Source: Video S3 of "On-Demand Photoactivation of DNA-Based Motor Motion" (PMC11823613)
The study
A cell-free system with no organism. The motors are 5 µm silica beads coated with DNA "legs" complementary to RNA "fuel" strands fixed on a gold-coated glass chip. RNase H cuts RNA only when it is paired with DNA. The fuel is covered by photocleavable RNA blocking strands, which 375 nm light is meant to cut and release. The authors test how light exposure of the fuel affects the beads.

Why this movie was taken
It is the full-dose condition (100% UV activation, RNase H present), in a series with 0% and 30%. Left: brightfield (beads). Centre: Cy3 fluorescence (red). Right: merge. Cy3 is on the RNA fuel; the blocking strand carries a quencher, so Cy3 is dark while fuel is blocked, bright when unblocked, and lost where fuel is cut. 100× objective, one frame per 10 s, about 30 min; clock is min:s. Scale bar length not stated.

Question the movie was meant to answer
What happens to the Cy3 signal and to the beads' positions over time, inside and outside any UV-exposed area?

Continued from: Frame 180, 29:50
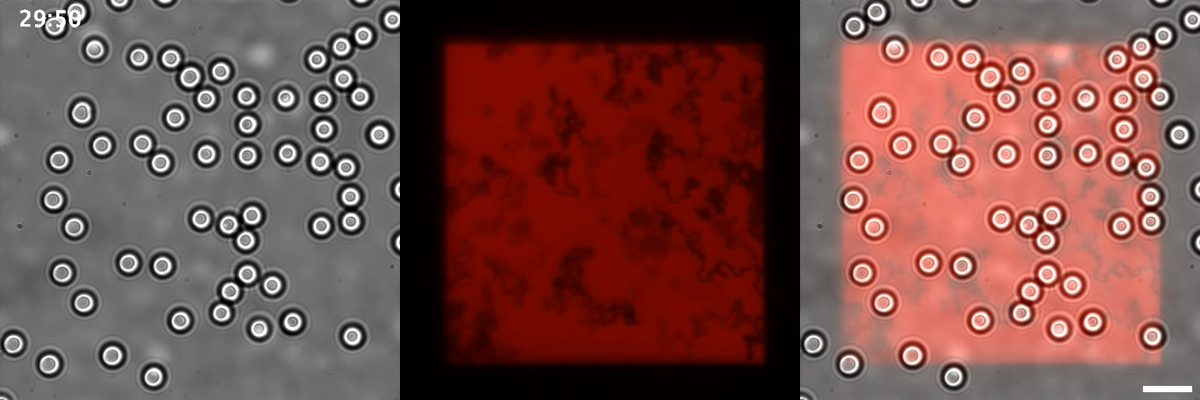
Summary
Silica beads carry DNA legs that pair with gold-anchored RNA fuel. RNase H cuts the paired RNA, freeing legs to reach fresh fuel nearby. At 00:00 the fuel is quenched, as expected if blocked. From 00:20 a sharp square brightens as quencher-bearing blockers leave, peaking at about 04:00. As it brightens, the typical 10 s shift of beads inside falls from 0.16 to about 0.07 bead diameter by 01:20, but not outside, which suggests loose leg–fuel tethering. From about 02:40 narrow dark streaks follow some beads, and by 07:00 winding lines persist after beads leave, so fuel was lost along their paths. The best runs cover roughly 8–11 µm in a few minutes (07:00, 14:40, 22:20). Between them, motors stall, fold back, form loops and restart, which fits a weak burnt-bridge bias. Beads wandering in from outside start cutting once inside (from 04:10, 10:30 and 22:00). Immobile beads rise from 3 of 30 (interval ending 07:00) to 13 of 39 (ending 29:50), although cutting continues and much fuel remains. Cy3 between tracks fades to about half its peak, probably by photobleaching.

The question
Largely answered. Inside the square, Cy3 brightens (00:20 to about 04:00), then is lost along bead paths (02:40 to the end), while the rest slowly fades. Some beads there travel slowly and leave tracks; others stay almost still. Tracks keep their places relative to the square, which itself shifts by about a quarter of a bead diameter. Outside, Cy3 stays dark throughout and beads move without trails, sometimes as far as motors; several that cross the edge then leave tracks. Activation is therefore clearly local. Outside cutting would be invisible on quenched fuel, so its absence is not shown. In the companion 0% movie Cy3 stays dark and bead steps do not shrink over 30 min. In the 30% movie the square brightens, but dark patches stay compact and no long lines form, though its beads already move little at the start. This supports dose dependence. RNase H dependence still needs a no-enzyme movie.

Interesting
1. Exposed fuel captures beads. Whole beads in the square rise from 34 at 00:00 to 42 at 07:00 and 46 at the end, with 17 inward and 6 outward crossings, and at least four newcomers cut tracks inside. Capture of these is well supported; how much of the net gain it explains is less certain, because the whole field also gains about eight beads. Compare crossings with unexposed squares and beads carrying noncomplementary DNA.

2. Tracks appear about two minutes after Cy3 first rises. Motors may need a threshold fuel density, or slow cutting may simply take time to become visible. The lag is fairly certain, its cause is not. Vary light dose and enzyme concentration separately, or add enzyme after full unblocking.

3. Motors stall over dense spots and some restart, as near 12:00, yet more stand still late on. Spent fuel may trap them until some legs reach fresh RNA at the rim, or sticking may accumulate. The stalls and restart are clear, the mechanism a guess. Compare stall times across leg and fuel densities, and use beads with an orientation mark to separate rolling from slipping.

